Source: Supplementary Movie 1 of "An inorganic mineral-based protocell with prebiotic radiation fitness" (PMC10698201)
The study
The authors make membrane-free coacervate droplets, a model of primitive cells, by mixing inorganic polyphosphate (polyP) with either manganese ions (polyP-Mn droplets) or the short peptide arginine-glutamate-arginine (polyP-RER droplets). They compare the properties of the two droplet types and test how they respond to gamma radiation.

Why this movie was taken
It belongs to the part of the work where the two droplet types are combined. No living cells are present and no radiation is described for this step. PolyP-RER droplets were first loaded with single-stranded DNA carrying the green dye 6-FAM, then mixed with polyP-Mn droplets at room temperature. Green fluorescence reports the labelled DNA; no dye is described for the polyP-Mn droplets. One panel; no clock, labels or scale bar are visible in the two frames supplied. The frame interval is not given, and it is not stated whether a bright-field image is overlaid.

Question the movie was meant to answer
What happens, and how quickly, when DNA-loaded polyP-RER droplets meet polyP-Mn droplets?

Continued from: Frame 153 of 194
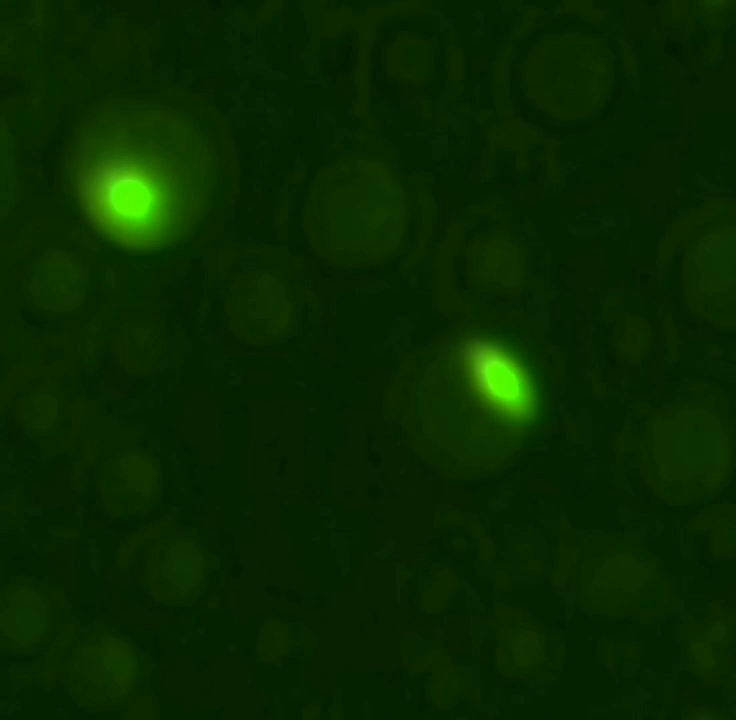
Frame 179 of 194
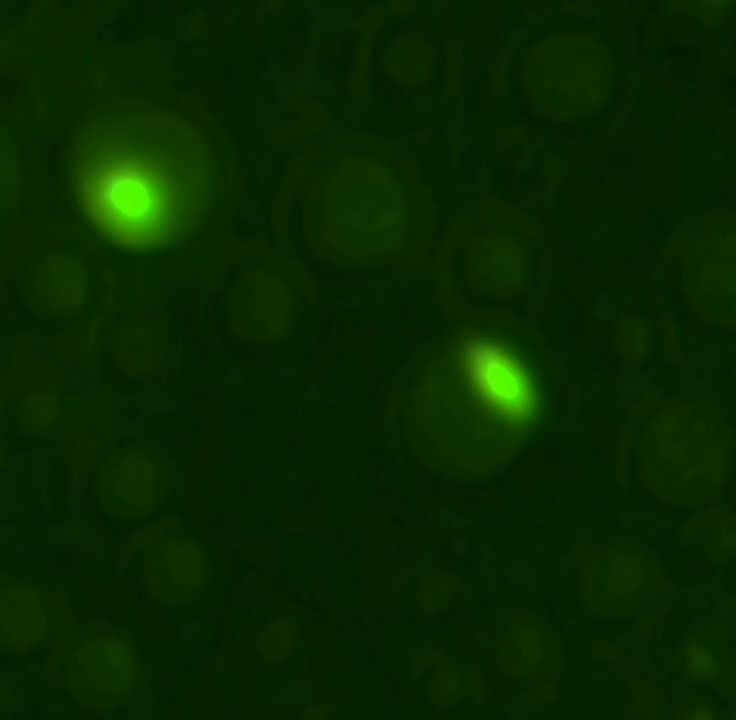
Both pairs stay at rest, and the polyP-RER liquid still holds its DNA apart from the probable polyP-Mn liquid. The lens keeps its place and tilt at the partner's rim and the other oval core stays off-centre, so neither is sinking deeper, rounding up or spreading. This fits a stable, partly engulfed arrangement, although very slow relaxation or overlap at different depths cannot be excluded.

The saturated cores shrink again, by roughly a quarter in the lens and an eighth in the other pair, while the outer outlines of the DNA signal hold, continuing the slow fading. A clipped core shrinks faster than the DNA signal itself: the lens's recorded light falls by only about 3%. Bleaching of 6-FAM still explains this best, with slow DNA leakage as an alternative. The lens's partner stands out a little more clearly, but so do several droplets not touching any DNA-rich liquid, so a small change in focus or image compression is likelier than DNA uptake. Such a focus change could also contribute to the shrinking cores, so the fading is weak evidence for any loss of DNA.

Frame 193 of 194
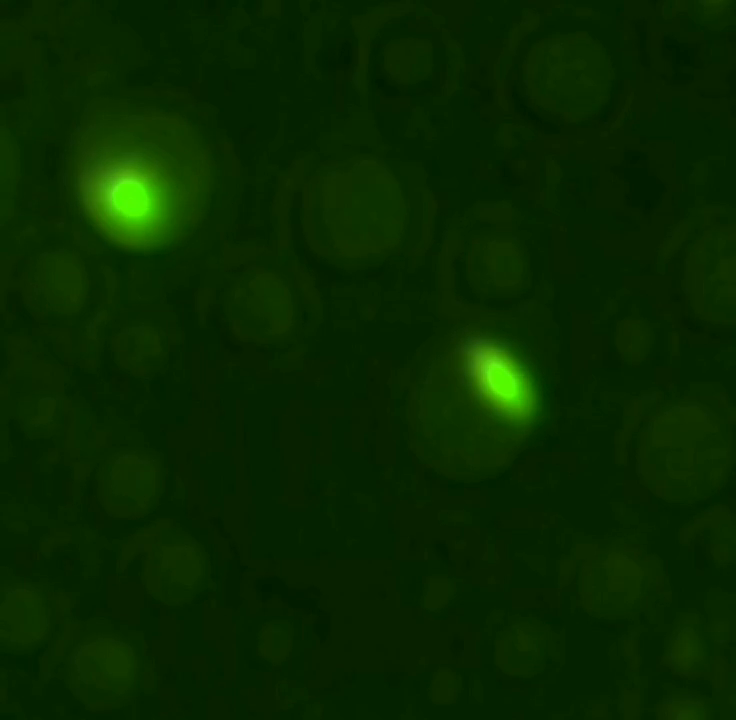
Both pairs end the movie at rest, with the polyP-RER liquid still holding its DNA in a compact compartment at or over its probable polyP-Mn partner. The lens keeps its place and tilt, and the other core stays off-centre. Since the lens appeared by frame 105, it has neither rounded up nor blended. That long rest fits partial engulfment at balanced interfacial tensions, though slow relaxation or overlap at different depths remains possible.

The saturated cores shrink marginally again within unchanged outer outlines, as slow bleaching of 6-FAM would produce; slight DNA leakage is not excluded. The lens's partner, which had stood out a little more, is no brighter now and if anything fainter, which further weakens DNA uptake as the cause.

Over the movie, the visible rearrangement at contact was brief compared with the drift before it and the rest after it. Its real duration is unknown without the frame interval. Labelled DNA stayed concentrated, but the unlabelled polyphosphate, peptide and manganese could have exchanged unseen.

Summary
Polyphosphate condenses with manganese or with the RER peptide into two membrane-free liquids, each kept round by interfacial tension. Labelled DNA marks the polyP-RER liquid; the dim droplets are probably polyP-Mn. At frame 1, one compact DNA-rich droplet lay near a dim neighbour, while a second, larger droplet showed diffuse DNA signal around a bright spot. By frames 17–29 that signal had become one saturated core in or over the large droplet. Its total recorded light rose by a third, so movement or focus explains this better than DNA re-condensing. The first droplet drifted closer by frame 55, then crept around its neighbour until frame 80, round and still separated by a clear gap. It crossed that gap abruptly: by frame 92 it was a blurred wedge at the neighbour's rim, and by frame 105 a lens straddling it. That lens persisted to frame 193, with no detectable DNA in the rest of the neighbour. The simplest reading is contact followed by partial engulfment without blending, probably with the RER peptide still holding the DNA. Overlap at different depths remains possible. With no frame interval, none of this can be timed in seconds.

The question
The movie answers partly. On apparent contact, a DNA-loaded polyP-RER droplet attaches to a probable polyP-Mn droplet, changes shape and stays a separate, DNA-rich compartment (frame 90 before, 92 during, 105 after). Frames 105–193 show the lens persisting without detectable DNA spread; the second pair, frames 29–193, agrees. This suggests a partly engulfed hybrid rather than full mixing. As for speed, the movie holds only about 16 distinct images, each repeated for about 12 frames. The droplet is separate in one, smeared along its path in the next and settled in the third, so capture and reshaping take at most about two image intervals, against seven of drift before and seven of rest after. The interval in seconds is unknown. One fluorescent view cannot prove engulfment, and the unlabelled polyphosphate, peptide and manganese may have exchanged.

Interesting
1. The polyP-RER liquid rests as a lens across the rim at one site and an off-centre oval at the other. These could be one partly engulfed shape seen edge-on and more face-on, set by three balanced tensions. The persistent lens is clear, the explanation moderately likely. Confocal stacks with both liquids labelled, at several salt concentrations, would test it.

2. The polyP-RER droplet circles its neighbour at a nearly constant gap of roughly half its own width (frames 55–90), then crosses it within about one image interval, far faster than its earlier drift. The gap is too wide for a draining film. Chance motion, local flow, or an unseen link between the droplets could bring about contact, after which interfacial tension would act. Confidence is low. Fast imaging of many pairs brought together with optical tweezers, with both liquids labelled and salt varied, would separate these.

3. The saturated core of the second pair shrinks steadily from frame 29, to less than half its area by the end, and the lens core also shrinks after frame 105, while outer outlines change little. Bleaching is likeliest; slow DNA leakage or focus change is possible. The shrinkage is clear, its cause moderately certain, and clipping exaggerates it. Unsaturated imaging at different light doses, with dark controls and DNA measured in the surrounding solution, would distinguish them.

